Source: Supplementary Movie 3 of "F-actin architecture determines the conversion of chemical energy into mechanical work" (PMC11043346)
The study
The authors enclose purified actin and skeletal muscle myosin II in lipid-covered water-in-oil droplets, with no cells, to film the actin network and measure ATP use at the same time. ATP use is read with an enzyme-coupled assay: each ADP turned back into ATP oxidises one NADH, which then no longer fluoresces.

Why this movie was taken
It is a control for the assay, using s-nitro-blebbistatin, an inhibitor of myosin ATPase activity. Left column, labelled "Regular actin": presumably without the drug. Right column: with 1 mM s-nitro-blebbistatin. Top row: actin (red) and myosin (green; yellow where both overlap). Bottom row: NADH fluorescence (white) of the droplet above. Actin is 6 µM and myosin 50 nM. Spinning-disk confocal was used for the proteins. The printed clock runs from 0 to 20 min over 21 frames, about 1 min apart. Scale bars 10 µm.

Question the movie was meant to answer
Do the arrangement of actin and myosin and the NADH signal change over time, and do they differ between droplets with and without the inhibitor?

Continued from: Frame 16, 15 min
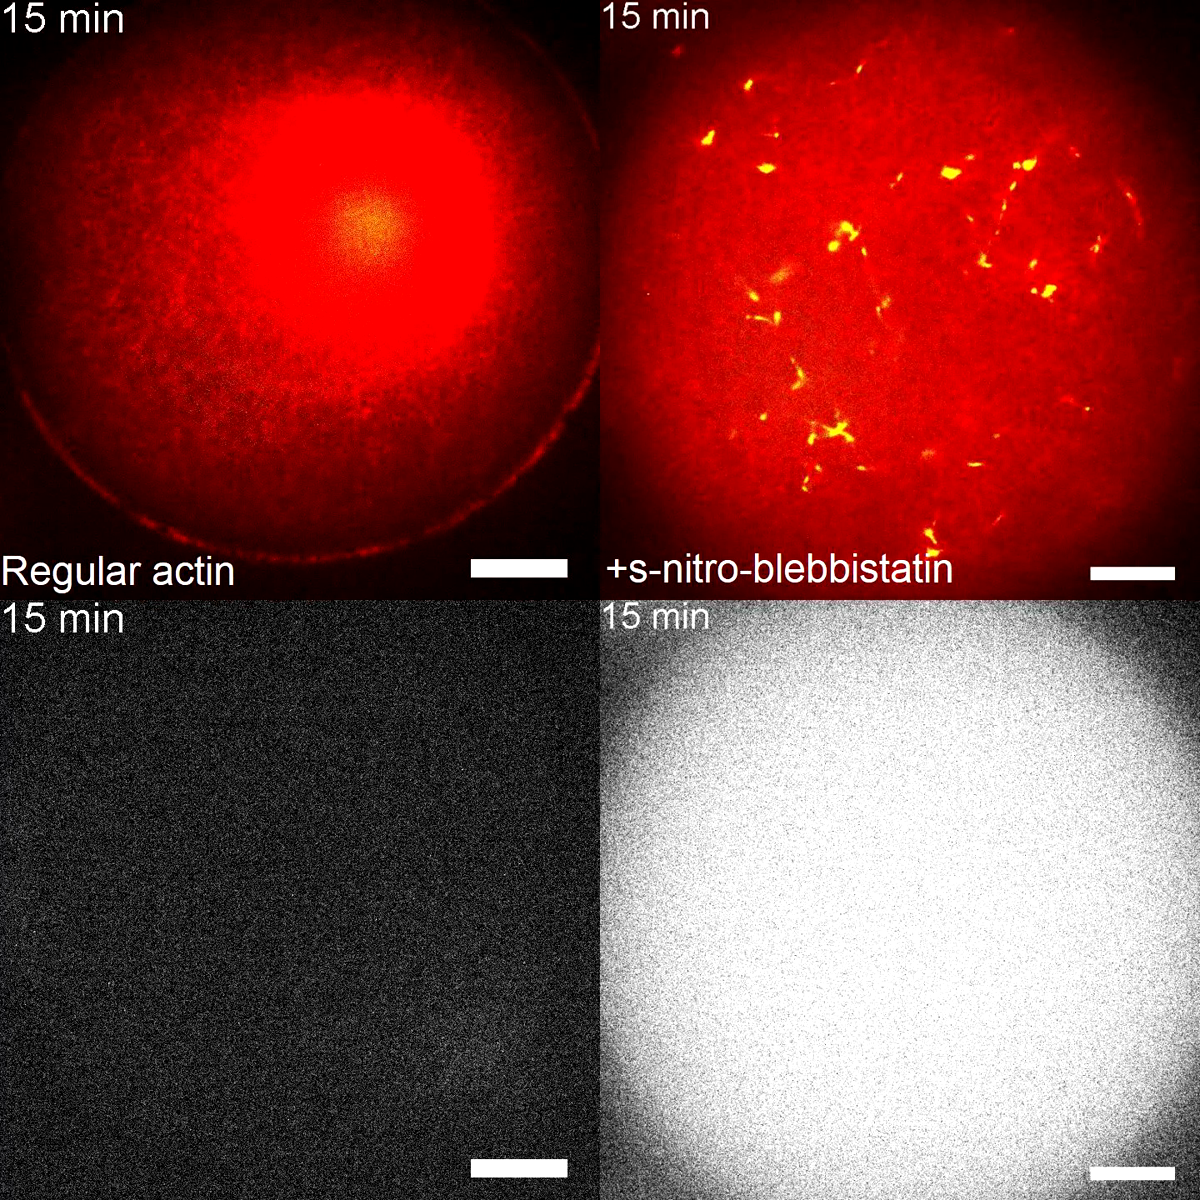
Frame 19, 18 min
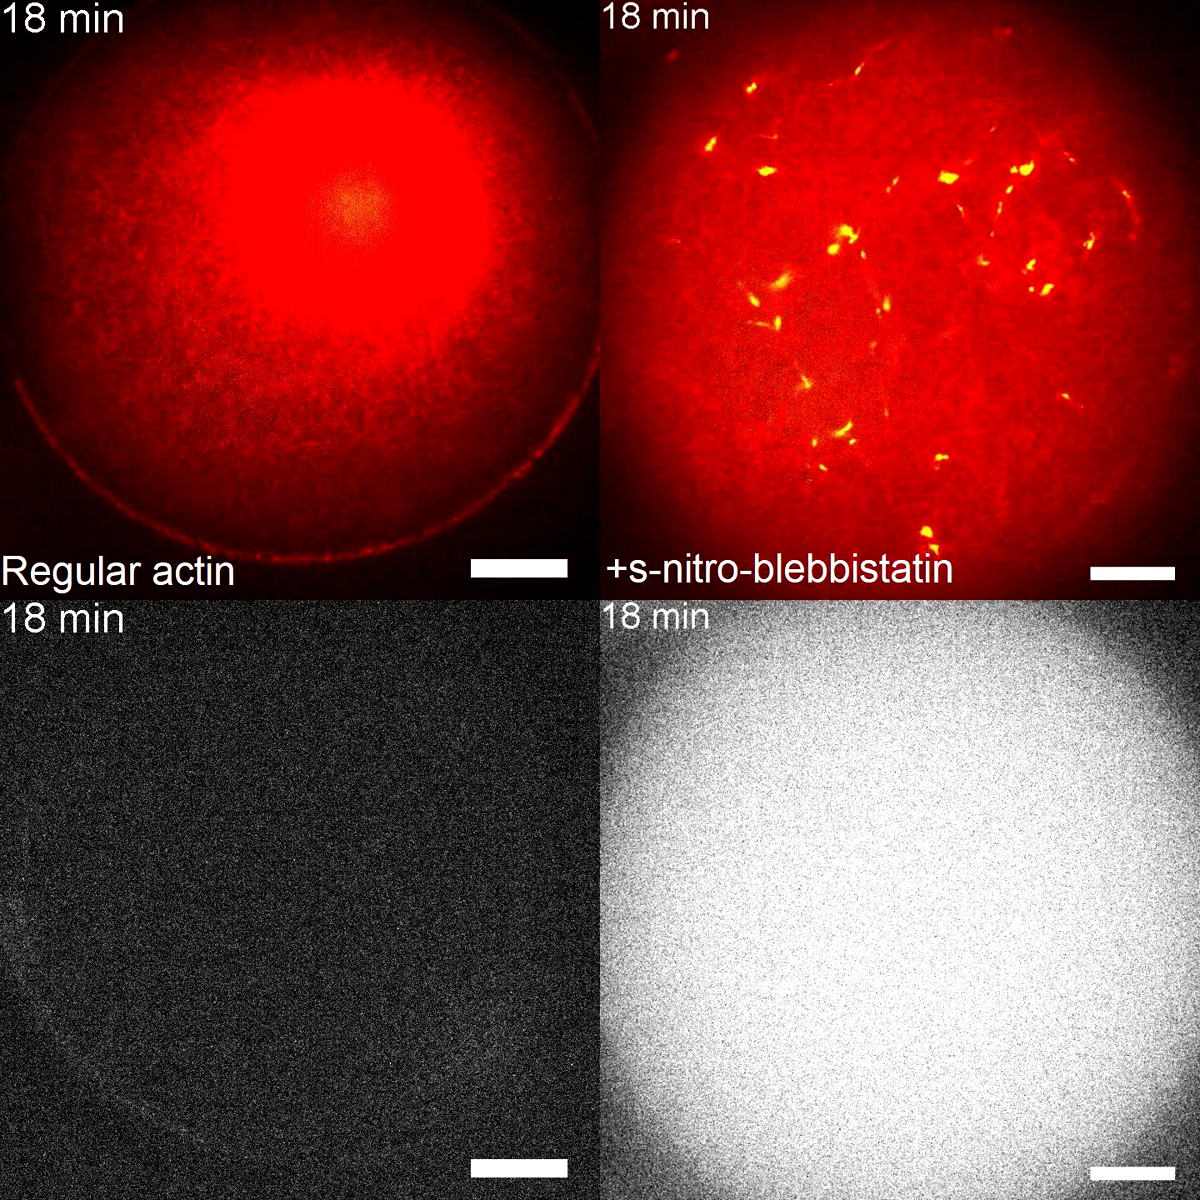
With s-nitro-blebbistatin, ATP use or another weak NADH drain continues, but slowly. NADH brightens slightly across the droplet from 15 to 16 min and then falls back; new NADH is unlikely, so illumination probably fluctuated. By 18 min the grainy, unsaturated zone covers more of the centre, yet the droplet is still near saturation, whereas the untreated one had fallen from near saturation to its floor within about eight minutes. That difference supports myosin as the main ATP consumer, if both droplets share display settings. The branched myosin cluster continues to fade to a remnant while others stay sharp, probably through focus, and the clusters draw together only slightly further.

Without drug, the actin aggregate and its myosin glow move together by about 2 µm, mostly between 16 and 17 min, while the droplet border barely moves. The myosin glow also dims to about half over this interval, whereas the actin mass keeps its size. The mass therefore probably drifts as a unit, partly out of the focal plane, rather than tightening or relaxing. A faint NADH-channel glow along the border is probably interface signal rather than recovered NADH, which would fill the interior.

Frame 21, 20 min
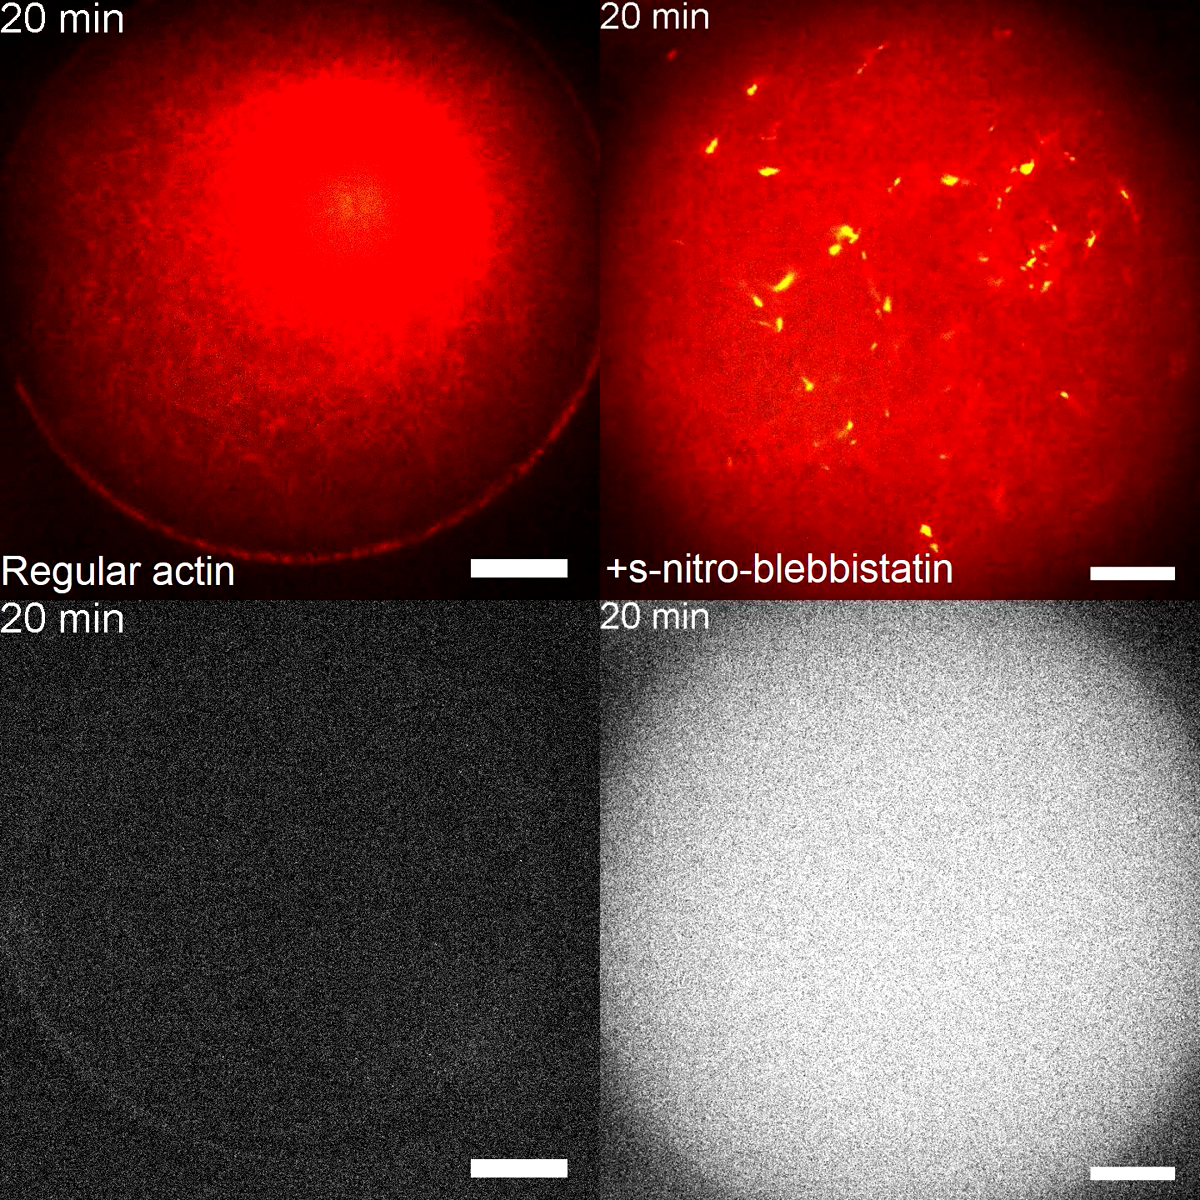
With s-nitro-blebbistatin, ATP use or another drain keeps consuming NADH while myosin still fails to gather the network into one mass. NADH fell at both 19 and 20 min, and even the droplet centre is now light grey rather than saturated. In a companion movie of this study, a droplet of actin without myosin reaches a similar brightness at 20 min, while the centre of one with neither protein remains saturated. Actin assembly or turnover plus some bleaching could therefore account for most of the loss here, if display settings match. Most myosin clusters hold their positions within 1 µm; a few new small spots sharpen beside one group at 19-20 min, through focus or local gathering.

Without drug, the contracted actin mass holds its place and size to within a few per cent, and NADH stays at its floor. Its myosin glow keeps fading, to about a third of its 15 min brightness, probably through focus or bleaching rather than relaxation, since the actin does not spread appreciably. Overall, the drug blocks large-scale contraction and slows NADH loss without abolishing it, consistent with myosin as the main ATP consumer; residual motor activity is not excluded.

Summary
Each droplet is a cell-free contractile network. Myosin II pulls on actin using ATP, and coupled enzymes rebuild the ATP at the cost of NADH. Without drug, motors had probably begun gathering actin before filming, since several myosin foci already sat in actin haloes at 0 min. The haloes merged by 2-3 min, the outlying foci converged by 7-8 min, and a compact actin mass about 28 µm across then persisted, off-centre, to 20 min, while its myosin glow dimmed late. NADH fell from the start at the droplet's unsaturated edge, dropped below saturation inside from 4 min, evenly as expected for fast-diffusing metabolites, and reached its floor at 12-13 min. ATP use therefore continued as visible rearrangement slowed, but the assay could not report it afterwards.

With s-nitro-blebbistatin, myosin remained in scattered clusters within nearly even actin. The clusters kept their spacing to 6 min, then drew together by about 10% to 20 min; the largest branched one faded while others sharpened. NADH also dimmed at the edge from the start, but more slowly, left saturation in the centre at 12-15 min, and remained bright at 20 min.

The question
The movie answers this clearly for structure and partly for ATP use. Without drug, actin and myosin contract into one mass (0, 6 and 12 min); with the drug they do not, through 20 min. NADH falls in both droplets, but much sooner without drug: at 12 min one is near background and the other still largely saturated. Edge signals, which are not clipped, show the same order: by 6 min less than half remains without drug and roughly 60-75% with it. This fits myosin as the main ATP consumer. Absolute rates and starting levels stay uncertain because the interiors are clipped, but droplet size is unlikely to explain the difference, since both are about 62-65 µm across. Companion droplets from the study help with the remainder: actin without myosin dims about as far by 20 min as the inhibited droplet, and a droplet with neither protein dims less, mainly at its edges. Bleaching is therefore probably a minor part and actin turnover a likely one, if display settings match. Drug fluorescence is uncontrolled, and only one droplet is shown per condition.

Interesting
First, NADH keeps falling by nearly equal steps from 8 to 11 min although the untreated network hardly moves. Myosin may spend ATP holding tension or cycling without productive work. The timing is clear, the cause uncertain. Adding the drug after contraction, with extra NADH and unsaturated imaging, would test it.

Second, inhibited clusters slowly approach one another, by about 6% from 6 to 12 min and about 4% more by 20 min. A few incompletely blocked heads may still contract the network weakly, which is plausible because blebbistatins dissolve poorly (PMC4886532) and the free dose may be below 1 mM. Confidence is low, since the same period brings clusters into and out of focus, and a tilting network could mimic the approach. Z-stacks and a drug dose series would help.

Third, the contracted mass stays about 6 µm off-centre while a thin actin layer becomes clearer at the untreated droplet's border. Filaments tethered to the lipid could hold the mass in place; in extract droplets, boundary attachments pull contracting networks off-centre against a recentring drag (PMC7173961). The layer is visible here, but tethering is a guess, and clearing of the interior may simply reveal the layer. Passivating the interface or cutting the surrounding actin by laser would test whether the mass recentres or recoils.

